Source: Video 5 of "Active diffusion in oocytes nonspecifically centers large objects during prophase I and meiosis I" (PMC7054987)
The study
The authors combine 3D simulations with microinjection of inert objects (oil droplets, fluorescent latex beads) into live mouse oocytes, and track how these objects move in the cytoplasm and what the actin cytoskeleton contributes.

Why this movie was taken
It is the drug-treated condition of the short, high-time-resolution droplet recordings. An oocyte from an OF1 mouse, kept arrested in prophase I with milrinone, was injected with a droplet of Fluorinert FC-70 oil and treated with cytochalasin D (Cyto D), which depolymerises actin microfilaments. Single panel, transmitted light, 37°C, no fluorescent marker. In such images the paper identifies a highly refringent object as the nucleolus inside the nucleus; droplets are round, about 5 to 30 µm wide. Nothing is labelled in this movie. Images were taken every 500 ms; this file has 180 frames, with a printed clock running from 0 to 298 s, so it probably does not show every image. Scale bar 10 µm.

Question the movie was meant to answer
How does an injected oil droplet behave over about 5 min in a prophase I oocyte treated with Cyto D?

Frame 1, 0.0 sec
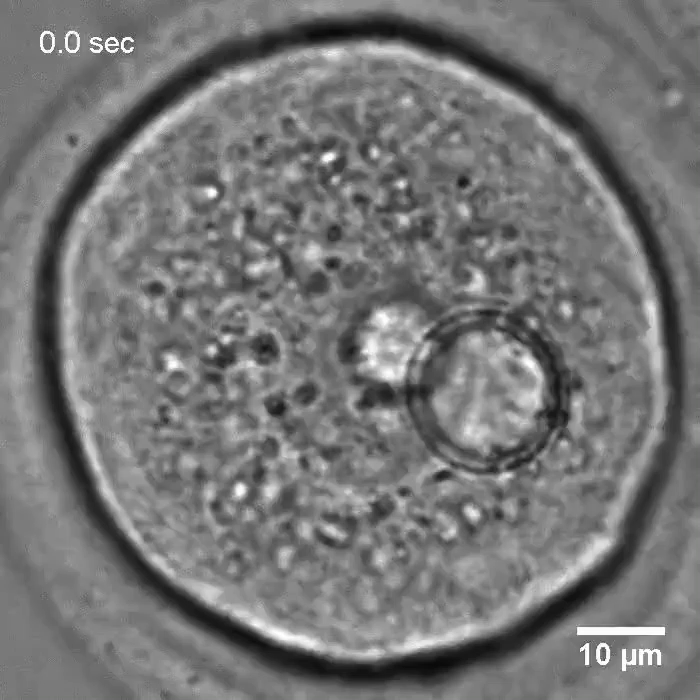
This is a fully grown mouse oocyte held in prophase I: milrinone blocks PDE3A, cAMP stays high, and the nucleus remains intact. The cell is about 70 µm across, and the bright, highly refringent body near its middle, roughly 9 µm wide, is probably the nucleolus. Smoother material around it is likely nucleoplasm, although the nuclear envelope is hard to trace. Granular organelles fill the surrounding cytoplasm, leaving a smoother zone beneath the cortex.

In untreated oocytes, other work shows that formin 2 and spire nucleate a cytoplasmic actin mesh, while myosin Vb drives actin-coated vesicles. Their activity stirs the cytoplasm, and a gradient in it is thought to push the nucleus toward the centre. The injected oil droplet has no receptors or motors of its own, so it tests whether these forces act non-specifically on any large object. Cyto D removes filaments, so the test is how much agitation or directed drift survives.

The droplet, about 18 µm wide, sits roughly 16 µm off-centre, abutting or overlapping the nuclear region in projection. Its round outline suggests that surface tension dominates any local deformation. The oocyte is also rounded and intact, with no obvious gross damage from injection or drug. One still frame cannot reveal motion, or confirm that actin is gone.

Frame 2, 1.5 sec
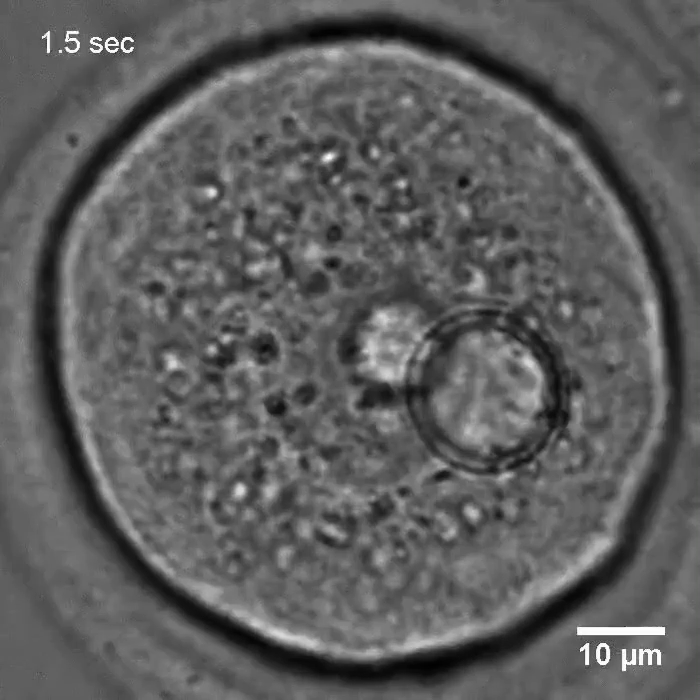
The oocyte's interior holds still over these 1.5 s. The droplet keeps its place against the nucleolus, and the granules around it, including those close to its cortical side, keep the same arrangement. The dimming, by about a fifth, affects the whole field, including outside the cell, so it reflects illumination rather than the cytoplasm.

The droplet's stillness says little by itself: thermal motion of an 18 µm object in viscous, crowded cytoplasm should be far too small to see in this time, and even active pushing may need longer to add up. The granules are a more sensitive gauge because smaller bodies are easier to displace. Their lack of visible movement fits weakened actin-driven stirring under Cyto D, but the interval is too short to separate that from normally slow motion. Microtubule motors are not targeted by the drug and could still move organelles, though no such movement is evident here.

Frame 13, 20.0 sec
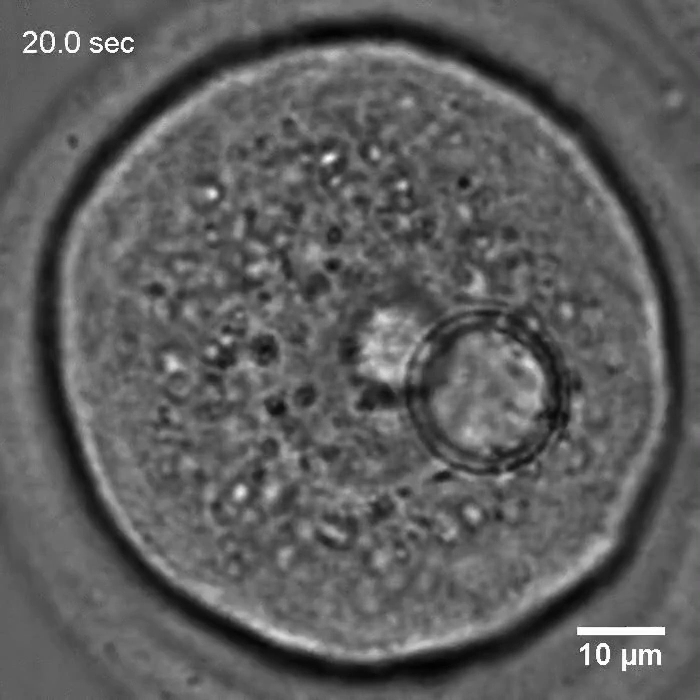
The oocyte's cytoplasm stays nearly locked in place over these 18.5 s, now long enough to be more informative than the last interval. The droplet and nucleolus keep their spacing, and the recognisable larger granules near the nucleus, beneath the cortex and around the droplet remain in the same arrangement. Steady transport at even 0.1 µm/s would have carried a granule almost 2 µm, so sustained directed movement of these bodies is absent in this plane.

Subtle changes in fine texture remain, and a faint round body on the far side of the nucleolus from the droplet's lower edge loses contrast, perhaps by shifting slightly out of focus. Small thermal or microtubule-driven movements could produce this, without any net flow. The stillness strengthens the case for weak stirring after actin loss, but without an untreated oocyte here, it cannot assign the cause. Slow droplet drift could also still emerge over minutes.

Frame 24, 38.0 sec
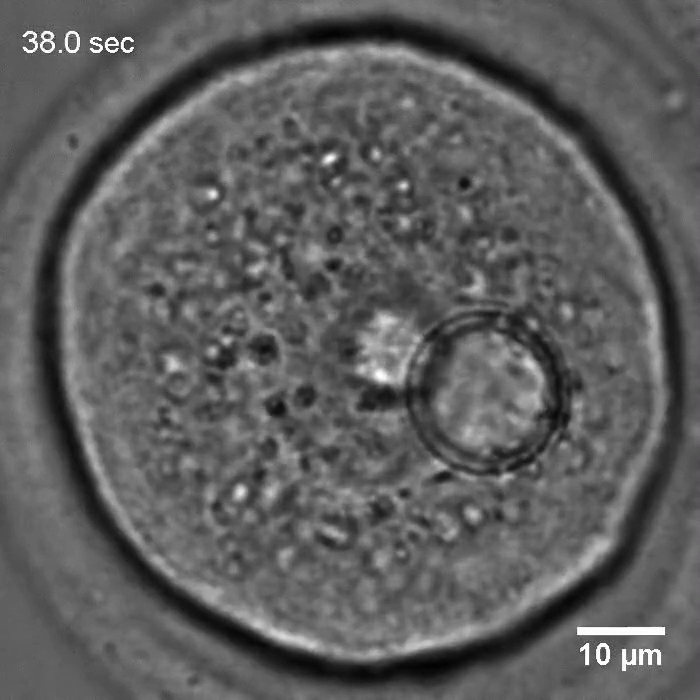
The nuclear region shows the only noticeable change, while the oocyte's cytoplasm stays locked in place. Within the last 10 s or so of this interval the nucleolus shifts by about 0.3 µm, mostly along the droplet's flank toward the dark bodies beside it and hardly away from the droplet. Its lower part becomes progressively brighter, the corner facing away from the droplet bulges outward by up to half a micrometre, and the dark border on that side pales. The droplet and the larger cytoplasmic granules hold their positions, so this is not drift of the whole cell or stage.

The nucleolus may be shifting or turning slightly inside a nucleoplasm that yields more readily than the crowded cytoplasm, or the whole nucleus may be rotating or moving slightly. Its edges do not all move together, which favours a tilt or a small change in depth over simple sliding. The envelope is too indistinct to choose, and so small a step is too little to call directed. The droplet's stillness continues to fit weak active forcing after actin loss: nothing yet pushes it toward the centre or the cortex.

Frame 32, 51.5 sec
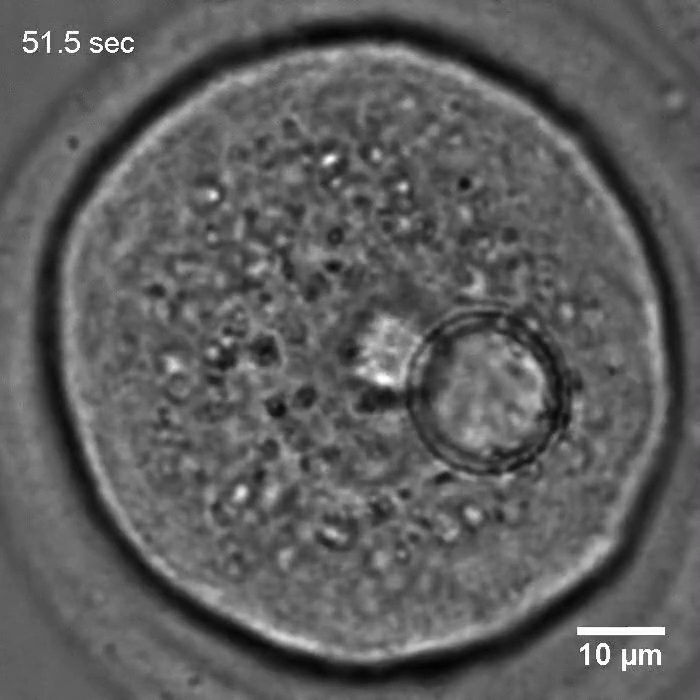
The oocyte's cytoplasm remains nearly immobile, and the droplet makes no measurable progress toward either the centre or the cortex over these 13.5 s. The larger granules around it also keep their places, so the droplet is not being held still within a moving cytoplasm; its surroundings are quiet too.

The nucleolus goes on slipping toward the dark bodies beside it, along the droplet's flank: its edge facing them advances by about 0.15 µm and brightens further, its opposite edge draws in by about 0.4 µm, and the dark border away from the droplet regains contrast. The unequal movement of the two edges again suggests a tilt or a slight change in depth of the nucleolus or nucleus rather than sliding as a rigid body. A few small granules change contrast without travelling, as expected from local thermal motion or weak microtubule-based movement. Large-scale stirring, the force thought to move bulky objects, is still not evident under Cyto D.

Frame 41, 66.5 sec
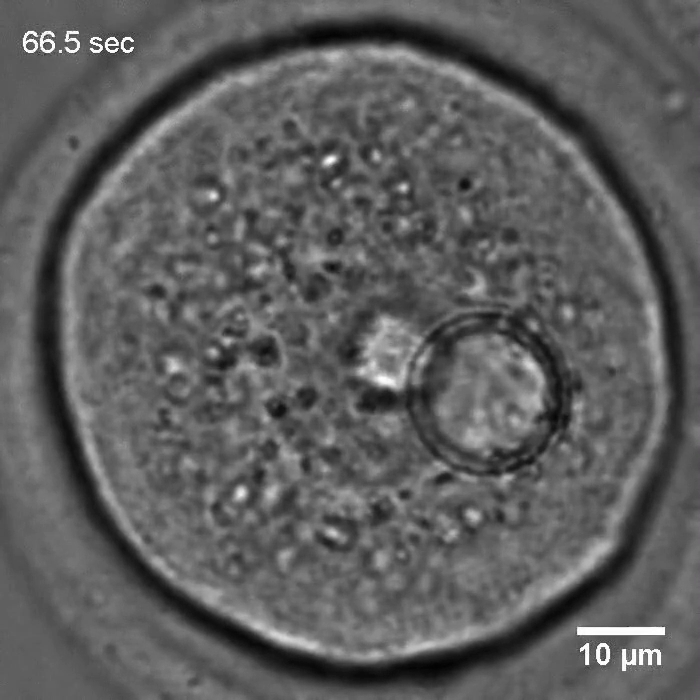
The oocyte's cytoplasm stays quiet, and the droplet has now gone just over a minute without detectable net movement. The larger granules also keep their arrangement, while a few small ones change contrast in place, consistent with local jitter or slight depth changes rather than transport. If this cytoplasm is about a thousand times more viscous than water (an assumed value), thermal motion would move an 18 µm droplet only about 0.1 µm in this time. Its stillness is therefore what passive diffusion would predict, with little active force added.

The nuclear region remains the most changeable part. The nucleolus's lower rim brightens and the dark material beside it gradually becomes denser, but its outline barely moves. A slight tilt or change of depth, of the nucleolus or the whole nucleus, probably explains this better than directed travel. Slow drift too small to resolve over a minute remains possible.

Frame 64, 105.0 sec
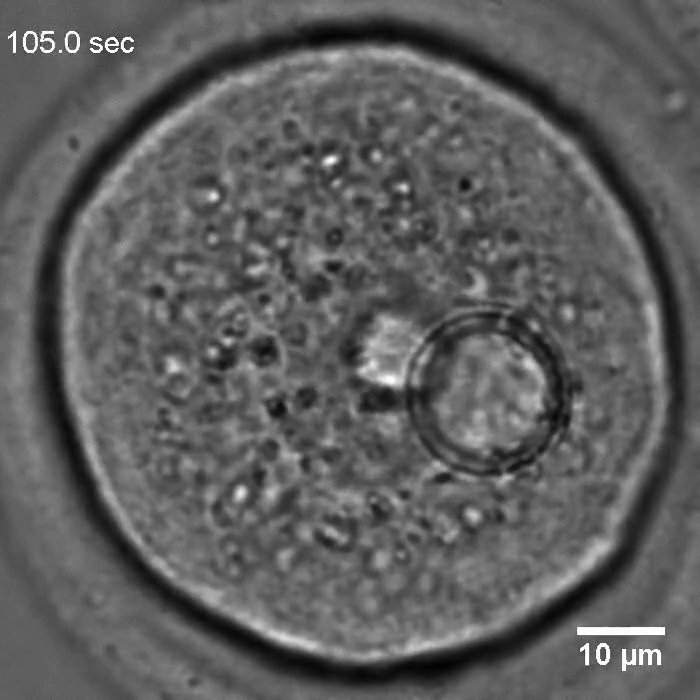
The oocyte's cytoplasm remains quiet for another 38.5 s, and the droplet shows no resolvable net movement. The larger granules between the nucleus and cortex also keep their pattern, while a few small ones change contrast without leaving their neighbourhoods. Organelles confined in crowded cytoplasm, jostled by heat or residual microtubule motor activity, would behave this way.

The nucleolus has nearly settled too: it slips back by less than 0.2 µm, its bright lower rim dims somewhat but persists, and the dark material beside it stays compact. Its earlier shift along the droplet's flank has therefore stopped and partly reversed, so it was not the start of travel.

In formin 2-deficient oocytes, other work shows that restoring the actin mesh recentres the nucleus only over hours, well below 0.2 µm per minute on average. A similarly slow droplet drift could escape detection here even with actin intact. The stillness therefore speaks more to weak short-term agitation under Cyto D than to the loss of centring, and an untreated oocyte is needed to attribute it to actin.

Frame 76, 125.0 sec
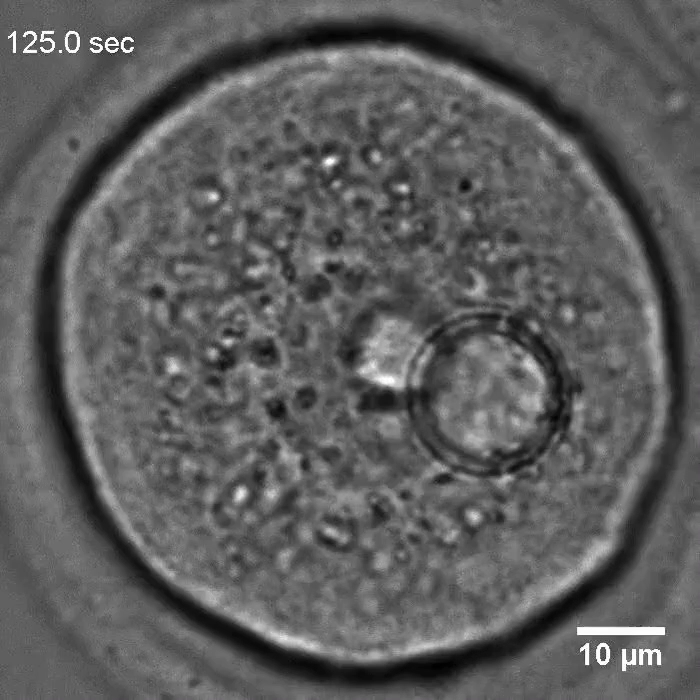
The oocyte's cytoplasm stays quiet for another 20 s, and the droplet still makes no headway toward the centre or cortex, now just past two minutes. Any displacement is at most about 0.2 µm and seems shared by the larger granules, so it is better read as a tiny shift of the cell or stage than as movement of the droplet through cytoplasm. The nucleolus and the dark material beside it also keep their places, supporting the view that its early shift was a brief adjustment.

The granules have kept nearly the same neighbours, which suggests an interior that holds its contents as well as lacking strong stirring. With actin presumably depolymerised, crowding by organelles, endoplasmic reticulum and the cytoplasmic lattices known in mouse oocytes could still confine large bodies. That is a guess: a merely viscous cytoplasm with little active forcing could look equally still over this time.

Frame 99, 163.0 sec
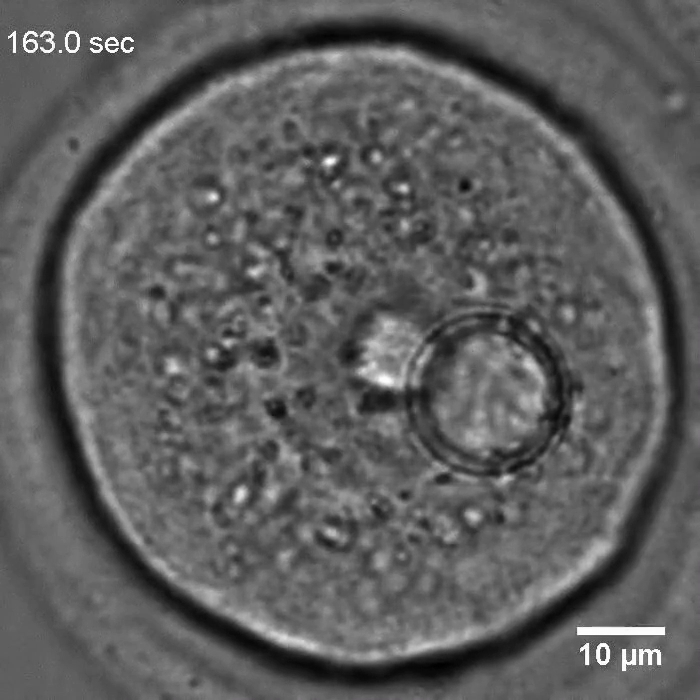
The oocyte's cytoplasm stays quiet for another 38 s, and the droplet still shows no resolvable movement toward the centre or cortex after 2.7 min. The nucleolus and the dark material beside it also hold their positions, so the early nuclear adjustment has not resumed.

The organelles are not completely frozen. Two dark bodies on the far side of the nucleolus from the droplet gradually lose contrast without moving sideways, while dark neighbours a few micrometres away stay sharp. A focus change across the whole cell would probably have affected them all, so these bodies have more likely shifted slightly in depth, by thermal motion or residual microtubule-based forces. The texture seen through the droplet also changes while its outline stays put; this probably comes from small movements of cytoplasm above or below, refracted by the oil. Such local, uncoordinated motion seems too weak to displace an 18 µm droplet measurably, in keeping with little large-scale stirring under Cyto D.

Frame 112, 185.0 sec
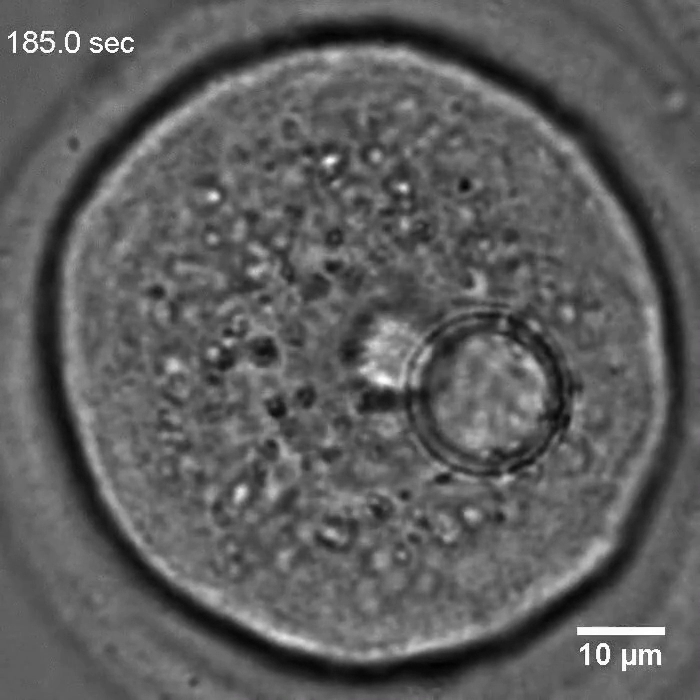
The oocyte's interior stays quiet for another 22 s, and the droplet, now past three minutes, still makes no resolvable move toward centre or cortex. The larger granules around it keep their neighbours.

What does change is small and local. A dark body several micrometres from the nucleolus, on the side away from the droplet, gradually sharpens and darkens without travelling, while an equally dark neighbour barely changes. As with the fading bodies earlier, a slight change in its depth is the likeliest cause, so organelles seem to jitter individually in and out of the focal plane. The dark border along the nucleolus's side away from the droplet also becomes a little more distinct. This may mean the nucleolus or nucleus has tilted or shifted by a few tenths of a micrometre at most, too little to count as travel.

Heat or residual microtubule motors could drive such uncoordinated motion. It gives the droplet no visible push, as expected if Cyto D has removed most large-scale stirring.

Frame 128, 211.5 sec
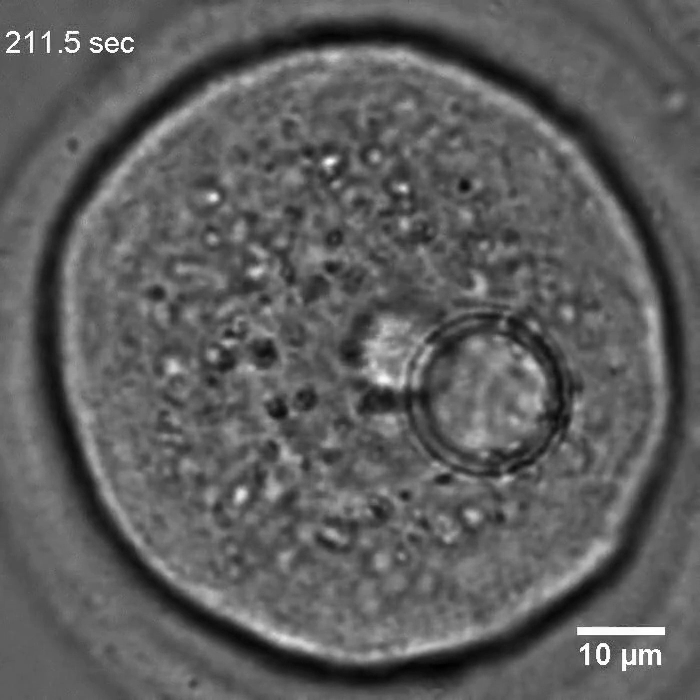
The oocyte's cytoplasm stays quiet for another 26.5 s, and the droplet, now 3.5 min into the recording, still shows no resolvable move toward centre or cortex. The two neighbouring dark bodies on the side of the nucleolus away from the droplet stay within about 0.2 µm of their earlier places and keep their spacing. Bodies about 2.5 µm wide would diffuse roughly that far at the viscosity assumed earlier, so this stillness needs neither active forces nor a confining network. It leaves the earlier guess about confinement open.

The nucleolus also stays put, although its lower rim dims slightly and the dark border on its far side remains distinct. A tiny change in tilt or depth would suffice, and the partial loss of the bright rim suggests a small fluctuation rather than continuing movement. No shared flow carries the organelles, droplet and nucleolus together, which continues to fit weak large-scale stirring under Cyto D.

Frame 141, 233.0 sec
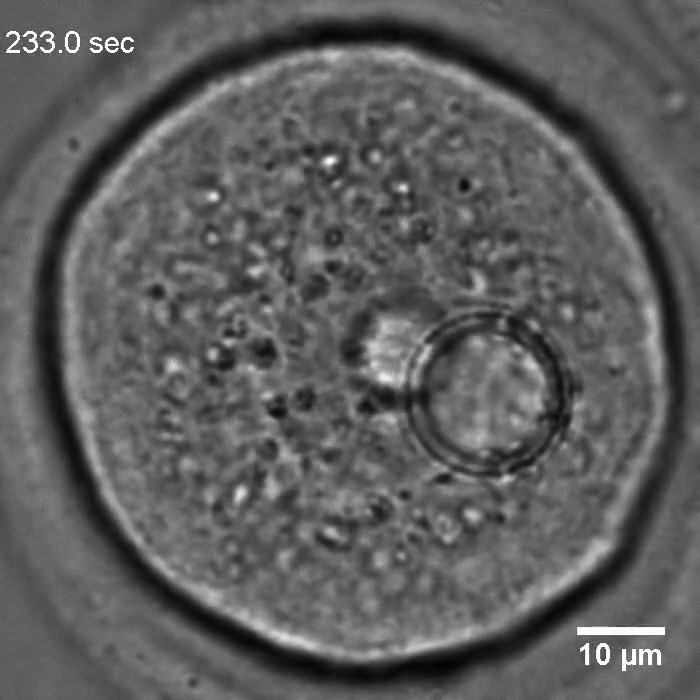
The nuclear region keeps changing slowly while the oocyte's cytoplasm and droplet stay put, now almost 3.9 min in. The dark border on the nucleolus's side away from the droplet extends gradually around toward its upper edge, and the dark patch below it partly resolves into two bodies, yet the nucleolus barely moves sideways. Larger granules only a few micrometres away keep their positions and sharpness, so a focus change across the whole cell is unlikely.

The nucleolus, or the nucleus carrying it, is probably tilting or shifting slightly in depth. Because the border has strengthened since about 185 s, I would soften my last reading of a mere fluctuation: a slow, continuing depth change is also possible. Thermal motion or residual microtubule forces could drive it. Perinucleolar chromatin might contribute to the dark border, but unlabelled optics cannot separate it from refraction at the nucleolus's edge. Whatever its cause, this local motion does not visibly displace the adjacent droplet.

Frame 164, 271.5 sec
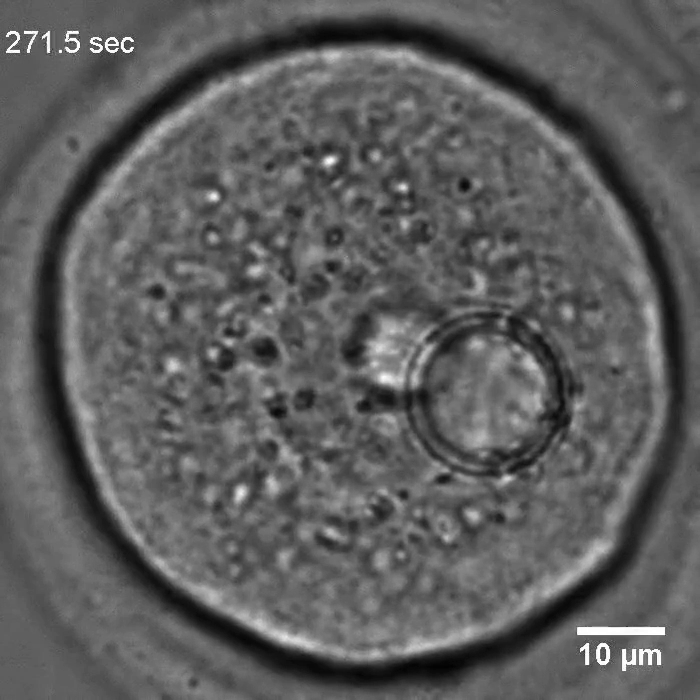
The oocyte's cytoplasm stays quiet for another 38.5 s, and the droplet, now 4.5 min into the recording, still shows no resolvable move toward centre or cortex. One organelle does move: a bright granule about 20 µm from the nucleolus, on the side away from the droplet, shifts roughly half a micrometre toward the cell interior, while a similar granule about 3.5 µm away keeps its place. So local a shift suggests a microtubule motor or a release from a crowded spot, although exchange of two granules in depth could look similar. No wider flow builds up that could carry the droplet.

The nuclear region again shows small changes. The upper edge of the nucleolus slips back by about 0.2 µm toward the dark bodies beside it, its lower rim brightens again, and the border facing away from the droplet strengthens. The two dark bodies remain distinguishable, though the gap between them becomes a little less clear. This partial reversal weakens my last suggestion of a slow, continuing depth change; small back-and-forth tilting or depth shifts, thermal or from residual microtubule forces, fit better.

Over minutes, then, the droplet behaves as a nearly passive body, consistent with Cyto D having removed most active agitation. Drift over hours remains untested.

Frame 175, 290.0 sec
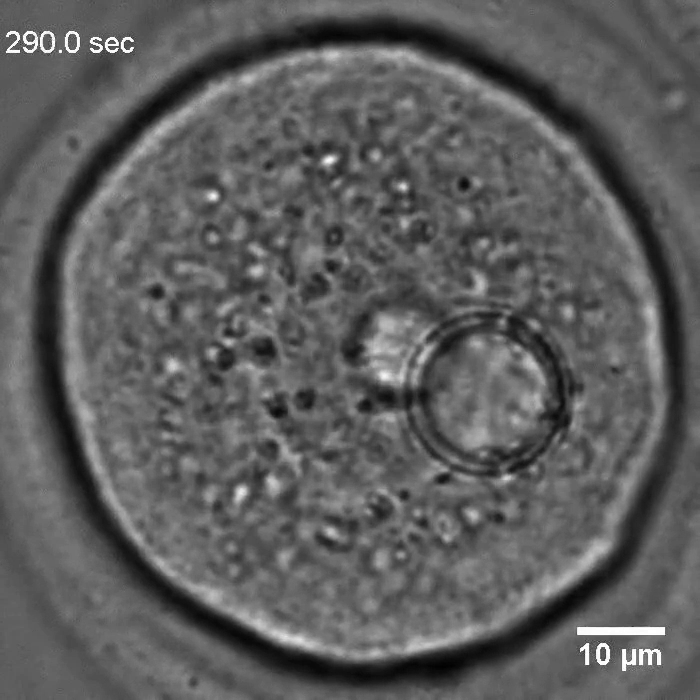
The oocyte's cytoplasm stays quiet for another 18.5 s, and the droplet, now 4.8 min into the recording, still makes no resolvable move toward centre or cortex. The larger granules, including the paired dark bodies on the far side of the nucleolus, keep their places and spacing. At the viscosity assumed earlier, heat alone would move the droplet only about 0.2 µm over the whole recording, so its stillness needs no active push and no special anchoring.

Beside it, the nucleolus slips back along the droplet's flank, away from the dark bodies: it shifts by about 0.2 µm overall, its upper edge advances by about 0.4 µm, and its lower rim loses most of its extra brightness. The gap between the two dark bodies becomes a little clearer. This reverses the displacement of the first minute, which supports small back-and-forth tilts or depth shifts rather than progressive movement. Residual microtubule forces or heat could cause them, but neither visibly moves the droplet. Attributing the quiet to actin loss still depends on comparison with untreated oocytes.

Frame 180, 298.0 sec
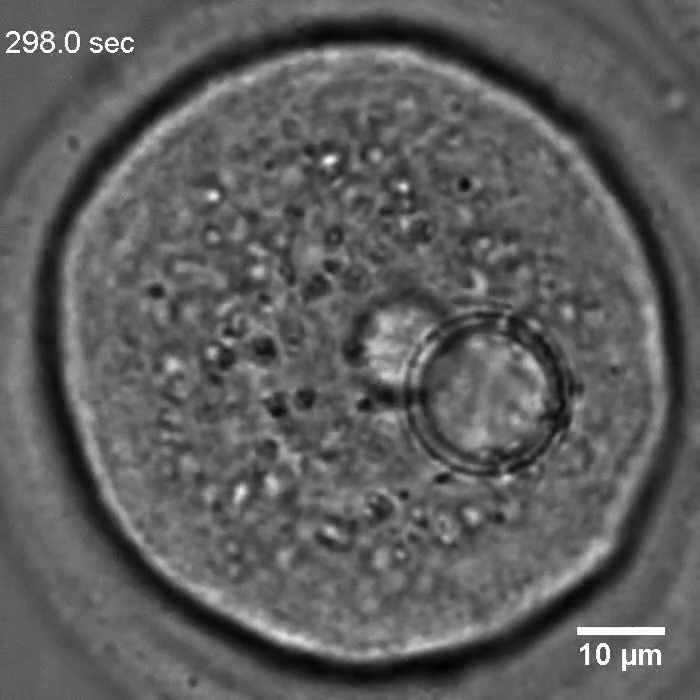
The oocyte's cytoplasm stays quiet through the last 8 s, and the droplet ends the nearly five-minute recording without a resolvable move toward centre or cortex. The larger granules, including the paired dark bodies, keep their places and spacing.

Only the nuclear region changes noticeably. The nucleolus continues the slip along the droplet's flank that began in the previous interval, by another 0.1–0.2 µm; its lower rim dims further and the dark border over its upper edge becomes more continuous. This brings the nucleolus back to its starting level along the flank and slightly beyond it, so a small back-and-forth tilt or depth shift of the nucleolus or nucleus remains the likeliest reading.

Under Cyto D, then, the droplet behaves as a nearly passive body in an interior with only weak local jitter. That is what loss of actin-driven stirring predicts, but the movie alone shows neither the state of the actin nor whether slow drift would appear over hours.

